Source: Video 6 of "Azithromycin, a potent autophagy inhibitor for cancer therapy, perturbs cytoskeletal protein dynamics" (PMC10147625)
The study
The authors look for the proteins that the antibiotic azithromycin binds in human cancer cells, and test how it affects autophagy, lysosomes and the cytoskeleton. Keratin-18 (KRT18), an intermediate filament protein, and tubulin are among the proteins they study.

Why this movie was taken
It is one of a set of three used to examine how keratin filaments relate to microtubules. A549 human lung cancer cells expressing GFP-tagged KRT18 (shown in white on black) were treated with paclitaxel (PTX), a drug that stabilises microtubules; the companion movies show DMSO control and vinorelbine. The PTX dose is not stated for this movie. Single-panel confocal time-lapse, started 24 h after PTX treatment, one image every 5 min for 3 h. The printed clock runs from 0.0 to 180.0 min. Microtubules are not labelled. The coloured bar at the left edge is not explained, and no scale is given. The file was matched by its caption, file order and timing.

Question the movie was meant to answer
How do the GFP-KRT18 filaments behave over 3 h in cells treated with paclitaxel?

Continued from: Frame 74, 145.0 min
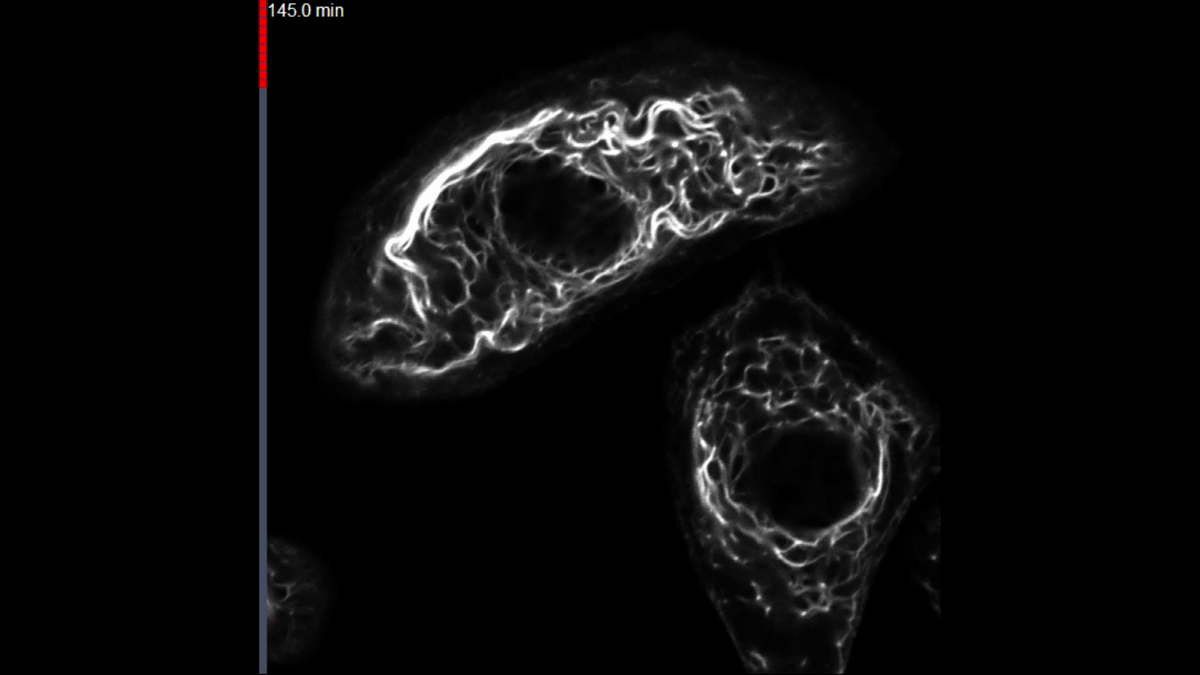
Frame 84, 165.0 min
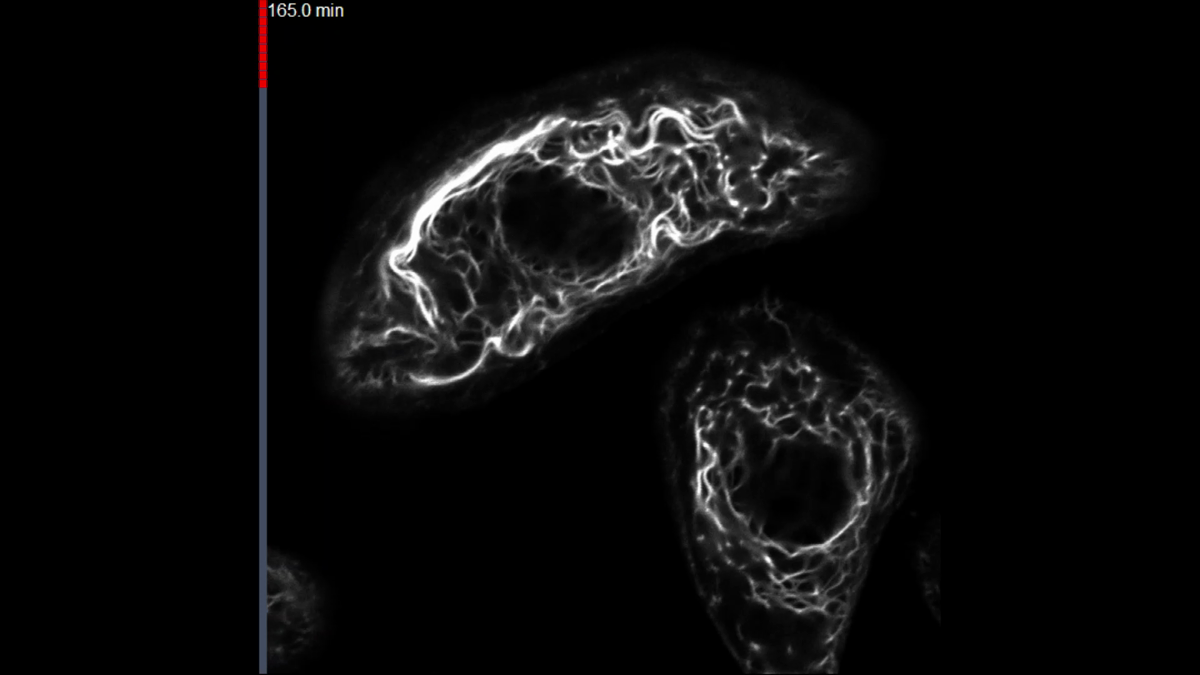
The consolidation I described is proving local and temporary: both cells now break up fine keratin in some places while gathering it in others. The neighbour releases the strands that joined its point to the elongated cell at 155 min, pulls in that point and its bulging flank, and spreads a narrow lamella from the facing shoulder, so it becomes rounder. Its polygonal mesh on the pointed side loosens into open loops and dots from 155 min, and a thin branched filament still reaches toward the retracting edge. On the tail side of the nucleus, the nested arcs and tail cluster give way to a layered mesh, perhaps by compaction and joining of short filaments. The clear nuclear space narrows slightly and a filament now crosses its margin, so keratin is either pressing over the nucleus or the section has moved toward the nuclear surface, which would also reveal more mesh.

In the elongated cell's arm, filaments around rounded gaps become progressively beaded, consistent with fragmentation, although strands crossing the optical section could also appear as dots. At the opposite end, the marginal bundle smooths into a taut-looking arc while its outer continuation thins to short spurs, suggesting tension or partial detachment. Its loop, the hook, the flank cable and both nuclear cages persist, so thick bundles remain the durable scaffold.

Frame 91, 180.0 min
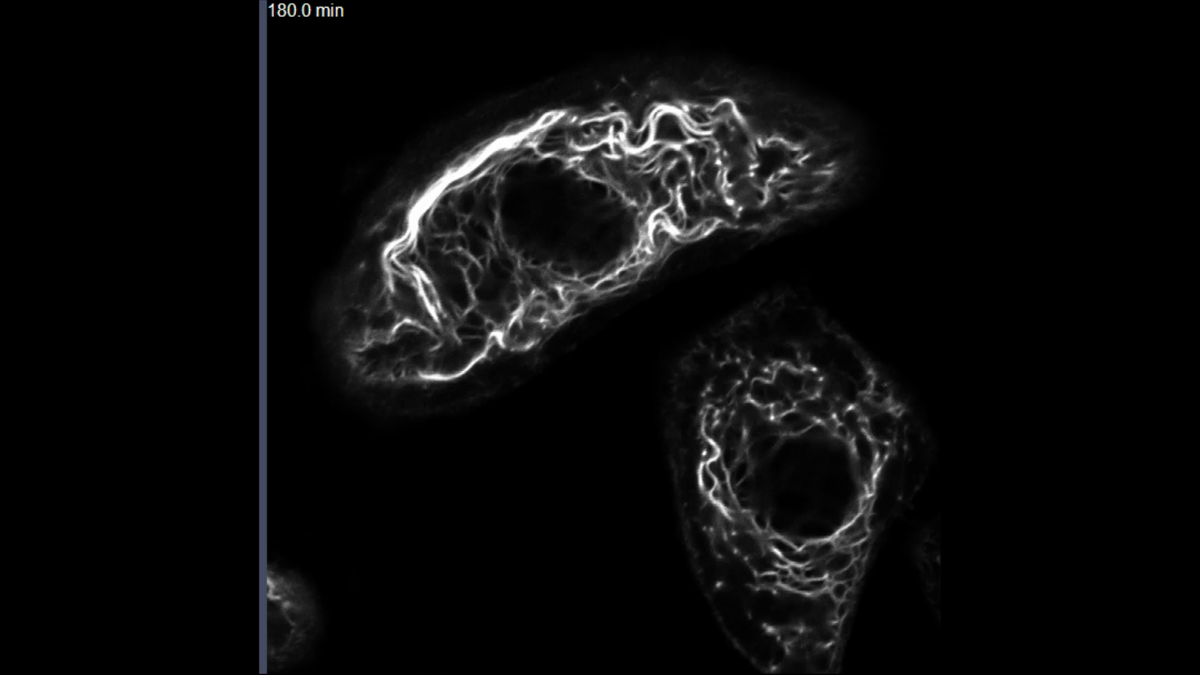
Over the final 15 min, both cells keep remodelling fine keratin around lasting bundles. In the neighbour, filaments on the bulging flank withdraw toward the nucleus, leaving sparse dots by 180 min, while a faint cell margin still extends beyond them. The keratin may be collapsing inward more than the cell edge retracts, although a focal change could hide thin filaments. The opposite side bundle becomes wavier, as if slack or compressed. An arched filament now closes the nuclear space on the pointed side, inside the cage's earlier outline, and faint strands cross that space, so it may pass over the nucleus instead of completing the cage at its rim. The thread toward the cell's point fades.

In the elongated cell, branches between hook and nucleus become a denser mesh, the hook loosens into parallel strands, and the marginal loop thins, suggesting local unbundling. Beaded arm filaments become partly continuous, so any fragmentation was not simply progressive.

Over 3 h in paclitaxel, keratin thus stays polymerised and mobile, with durable cables and cages. Whether stabilised microtubules slow or reshape this motion requires the DMSO comparison.

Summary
Keratin-18 filaments form a flexible, cross-linked scaffold that bundles along cell flanks and cages the nucleus. In these two paclitaxel-treated A549 cells it stays polymerised throughout but is never static. The elongated cell keeps one thick flank cable for 3 h. It buckles that cable's end into a hook by 35 min, which loosens by 180 min, and bows a bundle in its arm into an arch from about 65 min. A corner formed in the arm by 20 min moves gradually closer to the hook, by about 8% between 35 and 100 min, and comes apart by 105 min. The neighbour peels its broad front off the elongated cell by 35 min, spreads a keratin-poor lamella back at 45–65 min, and withdraws it by 95 min. Meanwhile its perinuclear arcs open into a branched mesh by 95 min. On the tail side of its nucleus it forms nested arcs by 145 min, then a layered mesh by 165 min. Thin filaments come and go within 5–15 min, whereas thick bundles and nuclear cages endure. Contraction and cell-shape change probably drive the bending. Joining, severing or focal shifts could explain the changing threads.

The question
After 24 h in paclitaxel, keratin neither dissolves nor freezes: bundles bend, fold, separate and straighten, while fine filaments rearrange around a persistent scaffold. The flank cable and cages at 0, 50, 95, 120 and 180 min show persistence. The hook at 50 min, arch at 95 min, released corner at 120 min and layered mesh on the tail side of the neighbour's nucleus at 180 min show remodelling.

Set beside the companion movies, this motion is slow. Small patches of network, matched after allowing them to shift, keep a median similarity of 0.92 after 5 min and 0.81 after 20 min here, against 0.65 and 0.50 in the matched DMSO movie (unrelated patches score about 0.38). Four DMSO fields from an earlier 12 h movie also score lower than paclitaxel, 0.71–0.79 and 0.52–0.60. The neighbour, dimmer and more mobile, still scores 0.85 and 0.71, and artificially saturating this movie to mimic the brighter control leaves 0.90 and 0.79. Vinorelbine, which opposes microtubule assembly, gives 0.94 and 0.83, much like paclitaxel. So in these fields keratin rearranges more slowly under paclitaxel than in DMSO. That both drugs look alike would fit a need for dynamic microtubules, not merely present ones, but altered cell shape, adhesion or stress after 24 h in drug could do the same. Microtubules are unlabelled, there is no pre-drug frame, paclitaxel has one field with two cells well seen, and the control cells are more spread and carry a brighter, denser network. Replicate fields are needed.

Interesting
1. The elongated cell's arm bundles become repeatedly wavy and arched while the flank cable stays smooth (95–180 min). Compression may act locally, with stabilised microtubules possibly contributing. The bending is clear; its cause is uncertain. Imaging microtubules, actin and keratin together, with myosin inhibition or laser cutting of bundles, would test it.

2. The neighbour moves its edge without moving its bundled keratin to match: a keratin-poor lamella spreads and withdraws between 45 and 95 min, and the bulging flank loses most filaments by 180 min while a faint margin remains beyond them. Keratin may lack peripheral anchorage or outward transport here. I am moderately sure of the separation, less of the mechanism. Z-stacks with membrane, desmosome and focal-adhesion markers, compared with DMSO cells, would test it.

3. Each main cell has a single, smooth-edged nuclear space, crossed only by faint strands late in the neighbour, although paclitaxel often yields multinucleated or micronucleated cells. These cells may not have passed through a faulty mitosis, or they may have done so without it showing in this plane. Confidence is low, because DNA is unlabelled. A DNA dye, lineage tracking and a dose series would test it.

